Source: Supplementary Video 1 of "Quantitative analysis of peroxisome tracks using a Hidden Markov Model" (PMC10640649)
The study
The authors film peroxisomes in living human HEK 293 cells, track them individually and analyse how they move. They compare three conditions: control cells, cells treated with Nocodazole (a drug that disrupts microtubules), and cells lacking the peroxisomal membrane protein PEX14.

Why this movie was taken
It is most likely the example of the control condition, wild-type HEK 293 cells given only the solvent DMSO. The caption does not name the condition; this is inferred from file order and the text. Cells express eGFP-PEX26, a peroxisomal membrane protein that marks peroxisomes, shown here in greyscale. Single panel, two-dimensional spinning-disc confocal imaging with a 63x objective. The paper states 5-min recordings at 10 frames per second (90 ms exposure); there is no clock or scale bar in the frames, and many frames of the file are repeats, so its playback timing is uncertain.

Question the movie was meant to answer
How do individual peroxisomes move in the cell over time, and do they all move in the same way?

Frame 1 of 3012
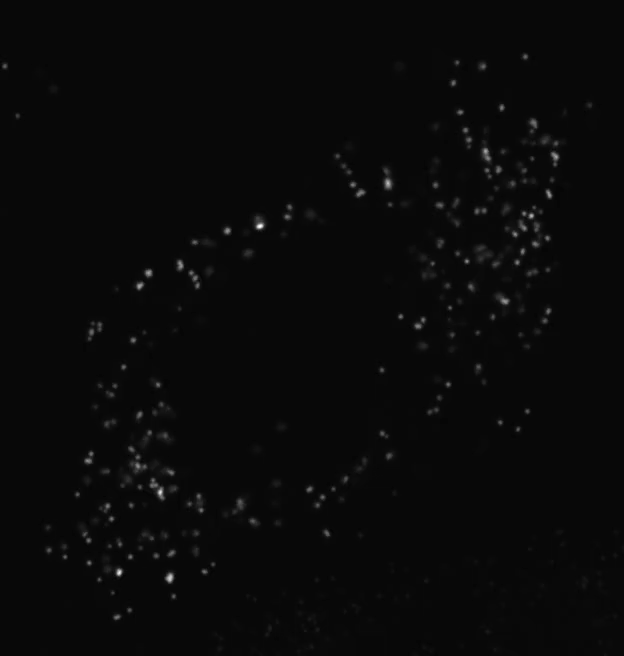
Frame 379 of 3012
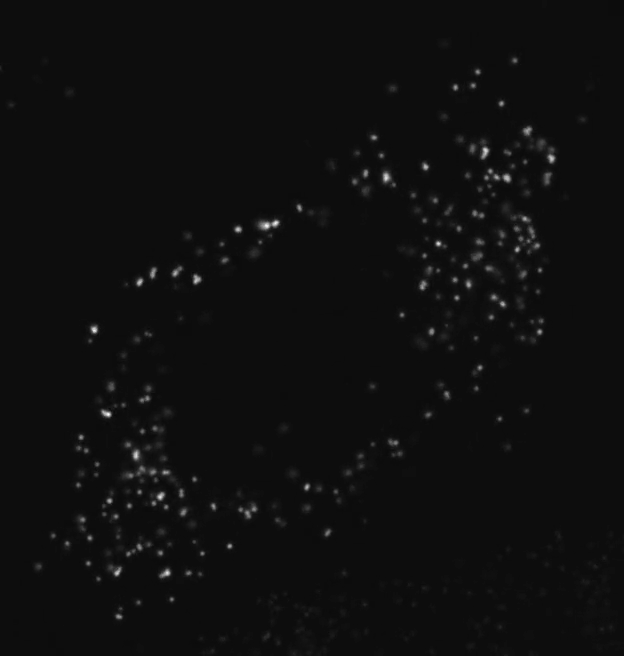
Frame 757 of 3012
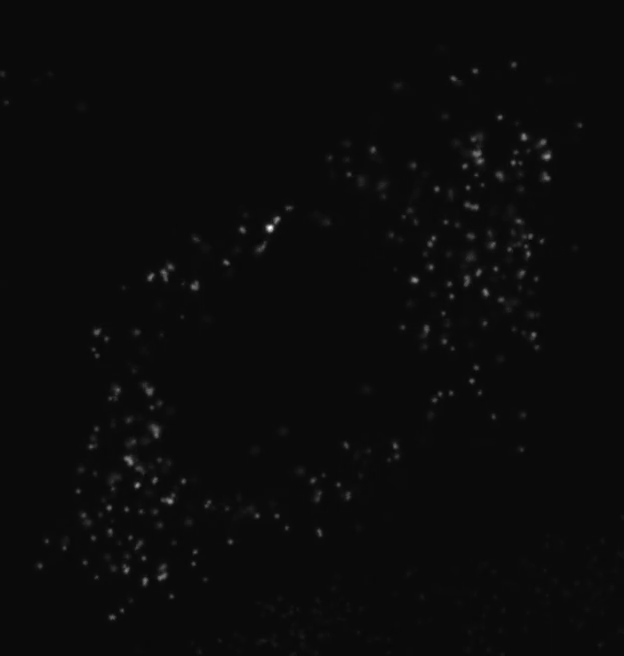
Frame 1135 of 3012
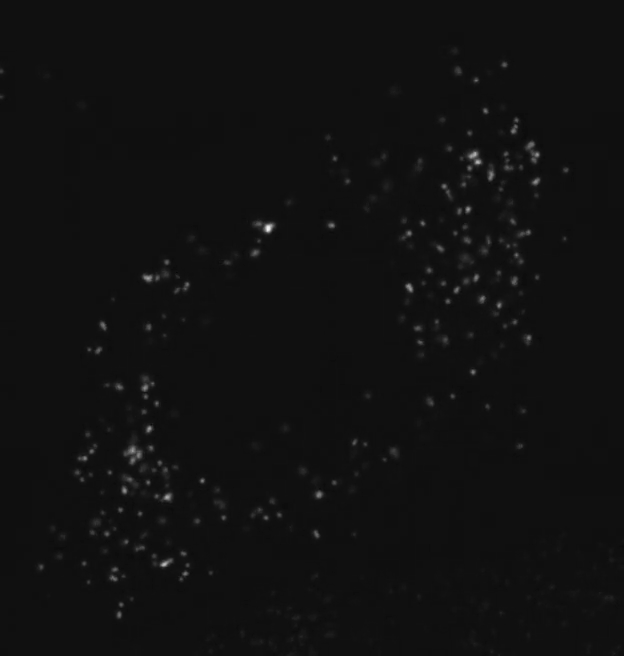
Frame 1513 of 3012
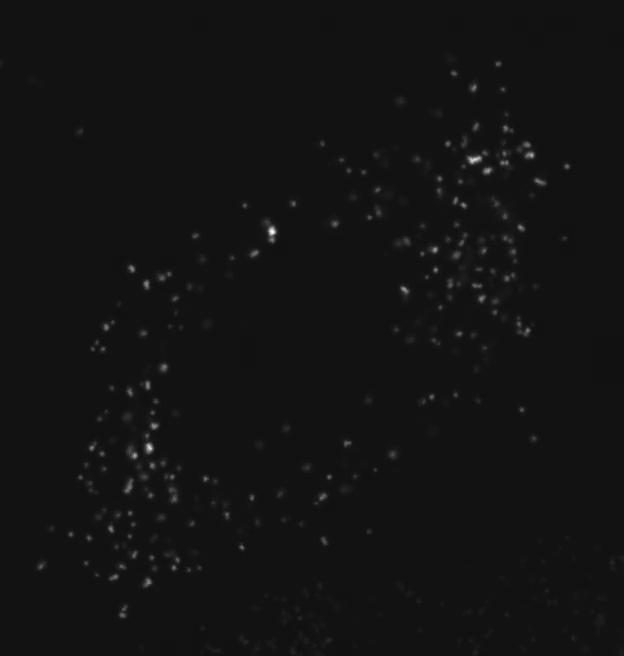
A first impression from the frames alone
Opposed slow drifts argue against simple one-sided cell retraction. Seen: the upper group and its tip peroxisome shift toward the nucleus. The anchored body above the nucleus shifts the opposite way, toward that group, by roughly one to two peroxisome widths. A lone dim peroxisome below the group, if the same one throughout, first moves slightly inward and then outward, by about four widths from its innermost position. The pair of blurred spots inside the nuclear outline stays almost fixed, so stage drift is unlikely. My summary suggested one-sided retraction. These opposed motions fit better with local contraction, or shear or rotation of the cytoplasm at that end. That cause is inference.

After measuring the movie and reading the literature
One cell end's peroxisomes are pulled inward together
In one filmed cell, the peroxisomes at one end drift slowly toward the nucleus as a group, the outermost fastest, while the supposed opposite movements turn out to be individual wandering and a mix-up between two organelles.

The cause of this movement could not be tested: the film has one organelle marker, one plane and one control cell. What follows is a description of that cell.

The first reader proposed that one end's peroxisomes move toward the nucleus while a body above the nucleus and a lone peroxisome move oppositely, so that simple retraction fails.

One of the three movements stands. The dense upper group shifts inward by about 6 px per 100 kept frames (246 tracks, interval 5.3-6.7), steadily through both halves; 33 of 37 long tracks go that way, with a spread as large as the mean. Image correlation without any tracking agrees and shows a gradient: 11 px at the outer edge, 8 in the middle, 4 near the nucleus, over 120 kept frames, while the lower group shifts 2 px the other way. An affine fit gives translation plus compression, no rotation, and marginal shear. Block resampling keeps the compression, and the pipeline recovers an imposed field. Uniform translation is therefore rejected, though the affine model predicts held-out tracks only slightly better.

The opposed drifts do not stand. The body above the nucleus shifts 13-17 px and partly returns, while others join and leave it. Seven of ten long neighbours go right and three left; the regional mean includes zero, and ordinary wandering has an SD near 10 px. The lone peroxisome is at least two organelles that overlap at frame 121, one then going in and one out.

The likeliest reading is ordinary: one end of the cell draws in or shortens and carries its organelles. Retraction against a fixed nucleus predicts the gradient, so retraction and local contraction are not separable here. Several measurements sit against a purely one-sided account: a left-rim drift, one bin in the far half moving at 5.1, a 12 px shift of one nuclear spot and moving spots in the neighbouring cell. Detections at the outer edge fall from 41 to 13 per frame, so tilt is not excluded, though spots do not broaden.

Video 2 shows a small uniform drift without compression; Video 3 drifts but has too few tracks for a gradient. The passages read, the four figures and the supplement show no bulk motion or correction. Particles swept along by a moving cell body are known in Acanthamoeba. What remains is a caution: in this end, drift raises long-lag MSD from 147 to 233 px2, but not single-step values.

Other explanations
Mild two-sided contraction of the whole cell: about 20%. For: whole-cell div -2.2 [-2.7,-1.7]; one of the non-upper bins moves toward the upper end, +5.1 [3.1,7.0] (27 tracks); left rim +2.7 [0.9,4.3]; lower group +2 px by image correlation. Against: lower group median 0.75 [-0.5,2.0], neighbouring bins near zero.
Rotation: curl interval spans zero in every fit; under 5%.
Shear as an added part: 2.4 [0.1,5.0] by track bootstrap, but [-0.1,5.1] and [-1.0,4.9] by blocks; the single term du/dy does exclude zero, 1.3 [0.4,2.2]. Marginal, about 15%.
Stage drift: regions do not share the motion; under 2%.
Focus change or tilt: size of isolated spots does not broaden (upper 23.4 to 20.8 px2, lower 20.7 to 20.3), but outer-box detections fall from 41 to 13 per frame, which inward movement, fading or focus loss could all give; contribution about 10%.
Push by the neighbour cell: its spots move vy +3.7 [2.1,5.5], so cells nearby are not still; no marker to test it; about 5%.
Microtubule transport inward: not separately testable; about 5%.
Anchored body as wandering or changing membership: about 80%.

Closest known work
Nearest: PMC5155589 (opened): in Acanthamoeba, intracellular particles are swept along with the moving cell body, and cell drift is separated from intrinsic motion. Same: bulk cell movement puts a common drift on organelle tracks. Differs: locomotion of a whole amoeba; here one end of one HEK 293 cell, peroxisomes, with a spatial gradient. That instance is all that is left as new.
PMC4895713 (opened): slow myosin-driven poleward drift of peroxisomes in Ustilago without microtubule transport; opposing cytoskeletal forces in COS-7. Same: slow collective drift. Differs: toward the growing tip.
PMC5888202 (opened, keyword search only): MIRO1 and mammalian peroxisomes; no match for drift, bulk or cell shape.
PMC535927 (abstract opening only): registration of global movement and local deformation of cells before particle tracking; the known remedy.
PMC2975642, PMC6125338 (abstract openings only): RhoA/myosin with peroxisomes; myosin-II and vesicle motion.

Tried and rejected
Coherent counter-drift above the nucleus: regional interval spans zero, 7 of 10 neighbours right, 3 left. Single lone peroxisome reversing: two organelles overlap at frame 121. Rotation. Uniform translation: rejected by block bootstrap and image correlation. Stage drift. Linking bias and non-independence of neighbours. Defocus broadening: not seen. Effect on single-step MSD: none. The common median shift of -11 px is dominated by upper-group tracks, since other regions do not share it (inference). Corrected from my first draft: Videos 2 and 3 are not free of drift, and the far half of the cell is not uniformly still.

